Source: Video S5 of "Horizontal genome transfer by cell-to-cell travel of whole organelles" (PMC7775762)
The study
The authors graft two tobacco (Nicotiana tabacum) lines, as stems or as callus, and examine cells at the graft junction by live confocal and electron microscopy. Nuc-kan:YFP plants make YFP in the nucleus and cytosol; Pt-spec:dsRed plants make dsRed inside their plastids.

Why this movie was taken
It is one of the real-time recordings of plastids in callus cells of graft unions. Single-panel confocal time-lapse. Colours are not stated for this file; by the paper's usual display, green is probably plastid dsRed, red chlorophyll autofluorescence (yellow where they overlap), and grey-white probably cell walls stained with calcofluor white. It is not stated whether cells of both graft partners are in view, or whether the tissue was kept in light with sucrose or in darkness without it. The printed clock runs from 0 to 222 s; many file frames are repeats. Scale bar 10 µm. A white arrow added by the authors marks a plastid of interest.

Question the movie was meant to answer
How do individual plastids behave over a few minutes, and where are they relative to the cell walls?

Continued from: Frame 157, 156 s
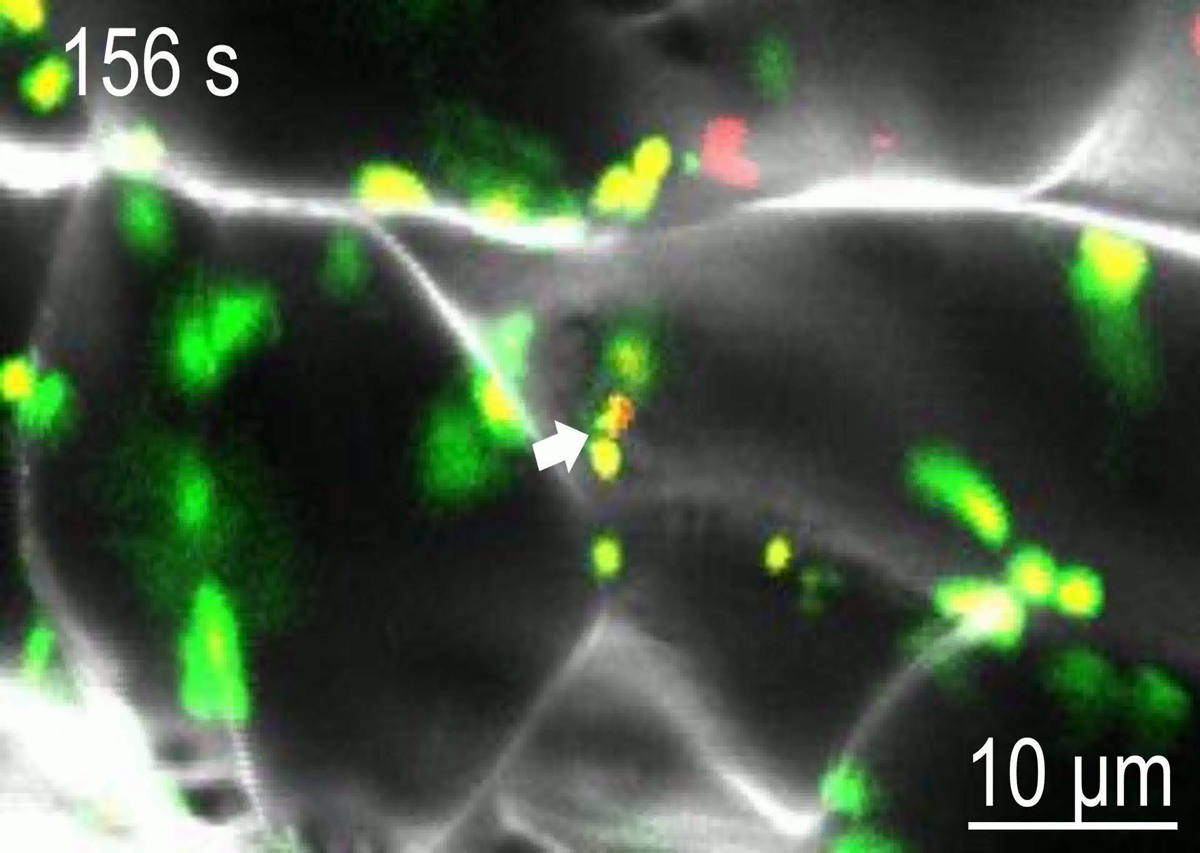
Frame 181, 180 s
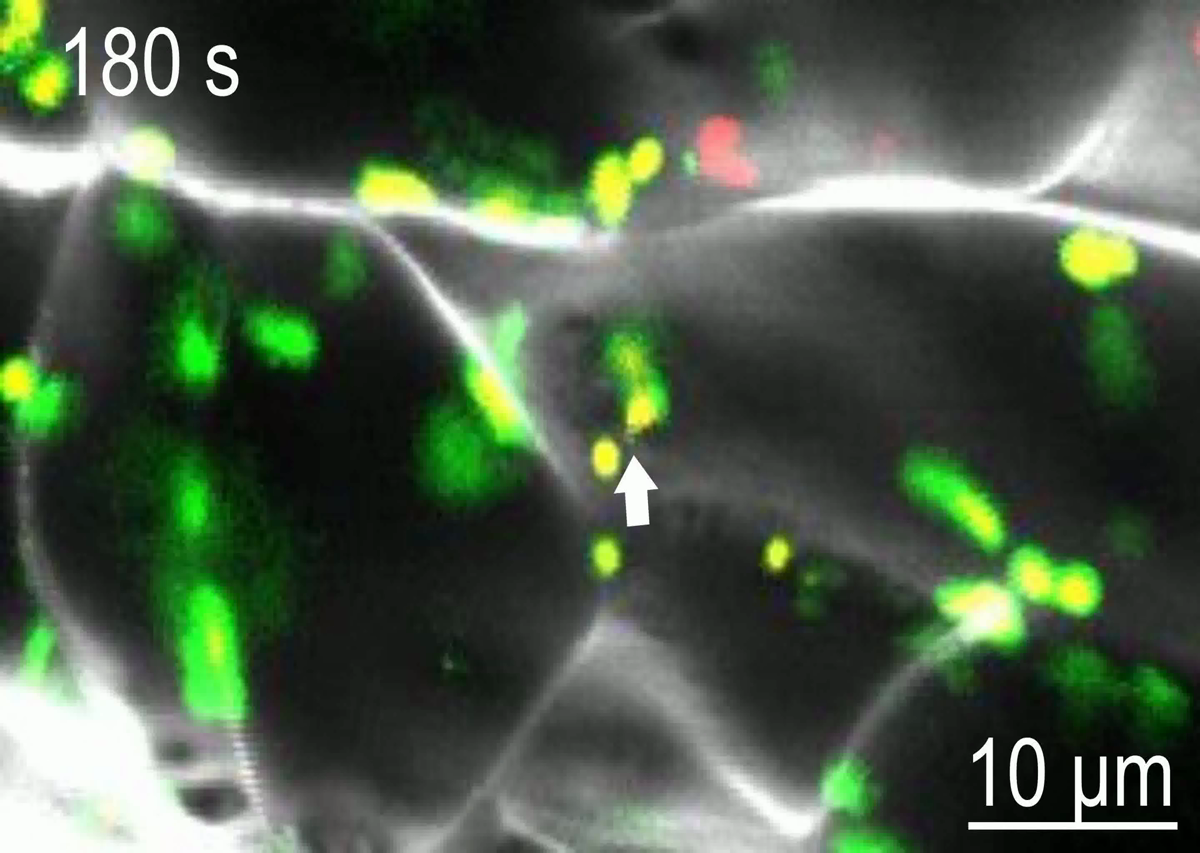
The mobile body beyond the oblique wall now looks more like a labelled plastid. It jostles against the stationary small plastid, shows mainly dsRed at 162 s and both signals again by 168 s, then moves off 1-2 µm until by 180 s it touches the diffuse plastid above. Such swings within seconds fit tumbling, changes of focus or movement between channel scans, and mean that its chlorophyll-rich look on arrival said little about its identity. Its short, halting steps suggest weak tethering with intermittent actomyosin pulls or streaming. It stays on the far side of the gap, so its origin is still unresolved, and contact doesn't show fusion. The lobe on the wall lengthens, its chlorophyll area growing from about 2.4 to 3.0 µm², so it shows no loss after the body appeared.

Elsewhere, some contacts come undone. Two chlorophyll-poor plastids, probably the pair that met by 132 s, separate by over 1 µm between 174 and 180 s, arguing against fusion. The compact profile made by the two-lobed plastid and its neighbour does not come apart: it pulls clear of a diffuse dsRed body below and regains a notch, but keeps a chlorophyll area of about 5 µm², against about 3 before they met. It therefore probably still holds both plastids overlapping, and the notch may simply mark where they touch. The upright plastid settles back at the thick wall's end.

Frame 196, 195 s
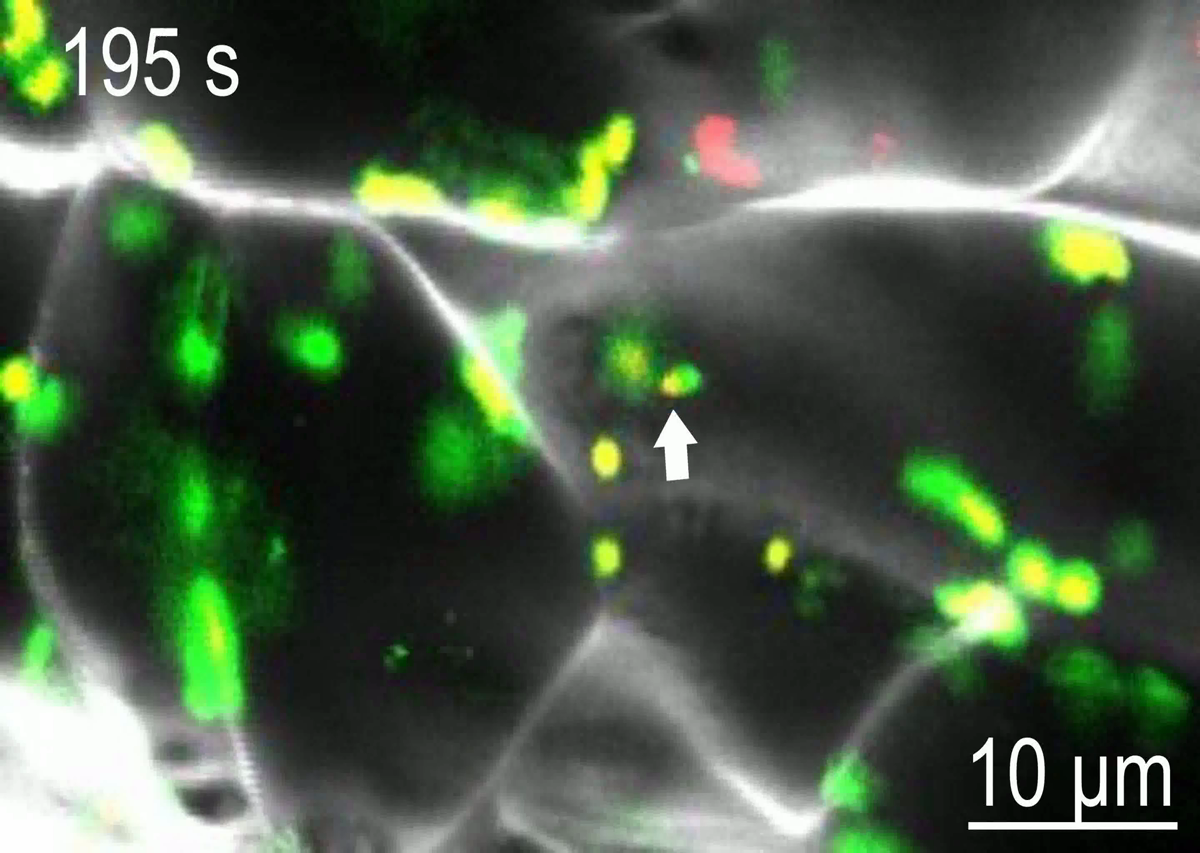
The mobile plastid beyond the oblique wall slips free of its diffuse neighbour, so that contact was temporary and gives no sign of fusion. It swings round the neighbour's side and is about 2 µm further on by 195 s, mostly in the first 9 s, then hovers. This averages just over 0.1 µm/s, fitting brief actomyosin pulls or streaming against weak tethers. Its chlorophyll now sits at one end and dsRed at the other, perhaps stroma extending past the thylakoids, though motion between channel scans could offset them. It is travelling away from the wall, and the lobe and small stationary plastid hold still, so its origin remains unresolved.

Across the wall from the lobe, the chlorophyll-poor plastid widens from a finger into a triangle, showing its envelope is still pliable. At the thick wall's end, the upright plastid and its neighbour form one continuous profile by 186 s but show a notch again by 195 s, again favouring two touching bodies. In the cell on the lobe's dsRed neighbour's side, the plastid that left its partner rounds up and drifts another 1-2 µm away.

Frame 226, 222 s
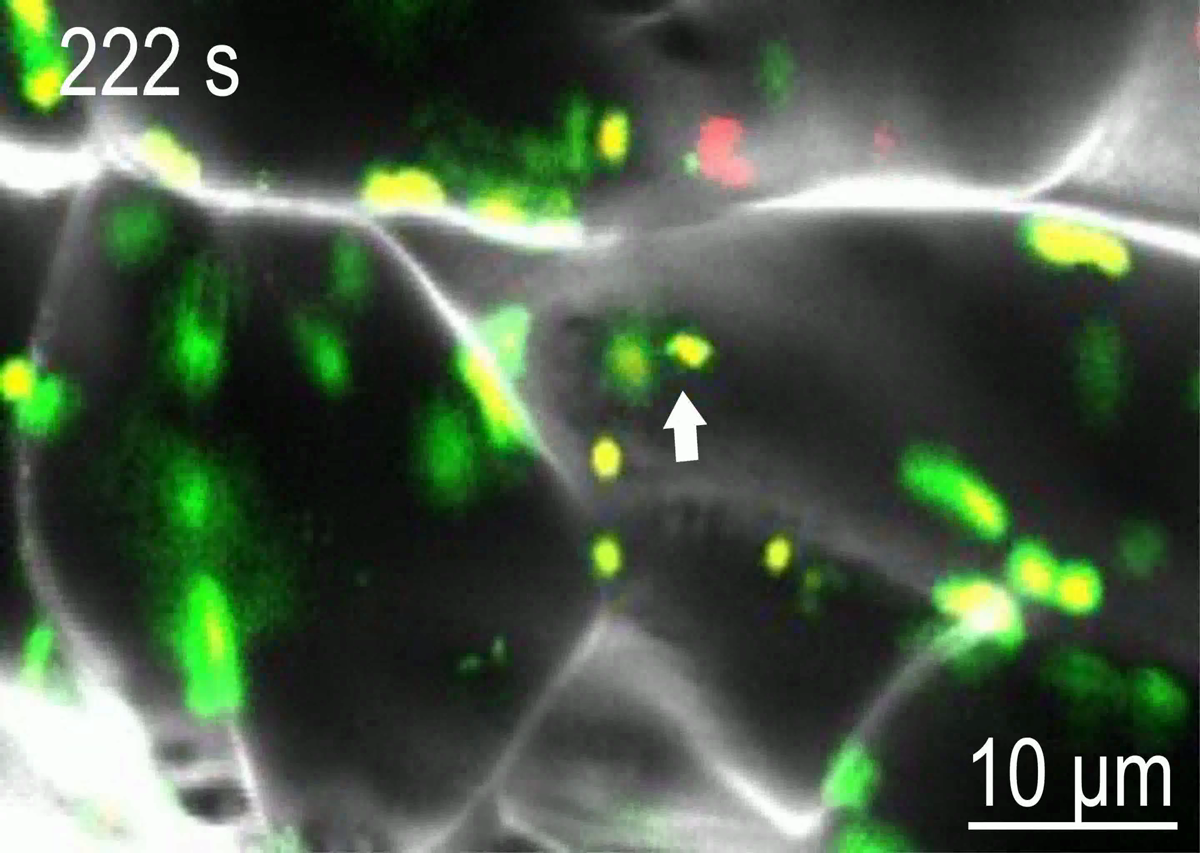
The mobile plastid beyond the oblique wall is still only loosely held: it turns back to touch its diffuse neighbour from about 198 to 213 s, then frees itself again by 216 s. It ends only about 1.5 µm from where it was at 195 s, so this is a tethered jostle more than directed transport. Its chlorophyll and dsRed sit apart at 198 s, overlap at 210 s, separate at 213 s and overlap again by 222 s. That flicker favours tumbling or movement between channel scans over a lasting stromal extension.

At the thick wall's end, the lower half of the upright profile fades from about 204 s, leaving a compact body by 210 s. This again suggests two touching plastids, one probably slipping out of focus. Further along, the notched profile that probably holds the two-lobed plastid and its neighbour stretches about 1 µm along the wall. Its parts stay joined, but it cannot say whether the original two-lobed plastid is dividing.

The lobe, the wedge and the small stationary plastid stay in place. The recording thus ends with mobile, pliable plastids close to walls, but no resolved crossing, and the mobile plastid's origin remains open.

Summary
These callus cells hold their plastids in thin cytoplasm beside walls and vacuoles, and each plastid switches between anchoring and movement. The fastest clear run came early: an elongated dsRed plastid glided 5-6 µm at about 0.5 µm/s by 12 s, then barely moved. Small epidermal chloroplasts in Arabidopsis average about 0.4 µm/s (PMC10726010). Actomyosin or streaming probably drives this, though neither was labelled.

Contacts were mostly temporary. Neighbours at the thick wall's end touched by 30 s, parted by about 93 s and later met again. The pair that met by 132 s separated by 180 s, without evidence of fusion. A two-lobed plastid and a neighbour instead packed into one profile by 153 s and stayed together, so its possible division can't be judged.

Envelopes reshaped within seconds. The plastid at the oblique wall rounded, flattened and drew back by 51 s. A chlorophyll-bearing lobe appeared there from 93 s, persisted to 222 s and grew.

Beyond that wall, faint dsRed-type signal bridged the gap at 129-132 s and again at 147 s. A small mobile plastid was visible beyond it from 153 s. It jostled its neighbours, moved a few micrometres away and twice broke free of a diffuse plastid.

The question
The movie answers this partly. It clearly shows that individual plastids range from still to intermittently mobile, and that they bend, lengthen and make reversible contacts (0-12, 93-108 and 174-222 s). Many lie within optical resolution of the walls, including the lobe pressed along the oblique wall at 108, 180 and 222 s.

The authors present this recording as transfer of a plastid through a wall pore. The sequence from 129 to 156 s is compatible with that: a dsRed edge advances, signal spans the gap, and a small plastid then appears on the far side. It does not resolve the passage. The far-side signal at 144 s precedes the mid-gap band at 147 s, and the lobe's chlorophyll area rises from about 2 to 3.4 µm² instead of dropping, so the lobe does not visibly give up a piece. A plastid entering focus remains possible. The cell beyond already contains dsRed plastids at 0 s, so the label cannot tell where the mobile one came from. One optical plane and unknown partner identity leave transfer between graft partners undecided.

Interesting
First, chlorophyll-only bodies occur in the upper cell near dsRed plastids, with no wall visible between them: one group travels (0-48 s), and a later pair stays nearly in place (108-222 s). One cytoplasm might hold plastids of both partners, but silenced dsRed, autofluorescent material or overlapping cells are possible. Confidence is low; spectral imaging, z-stacks and plastid-genome markers would test it.

Second, three compact plastid-like bodies, under 2 µm, stay fixed for 222 s while others travel. Two lie along the faint stretch between the oblique wall and the wall junction below. Their stillness is certain; anchoring in cortical cytoplasm or at a wall opening is a guess. Actin inhibitors plus correlative electron microscopy could distinguish these.

Third, a chlorophyll-poor plastid creeps down from the thick wall and spreads into a wedge directly across the oblique wall from the lobe (111-222 s). Opposed plastids might mark a local wall site, or this may be chance. The spreading is fairly clear, the pairing's meaning very uncertain. Volume imaging, photoconverting one plastid and scoring many walls would test it.

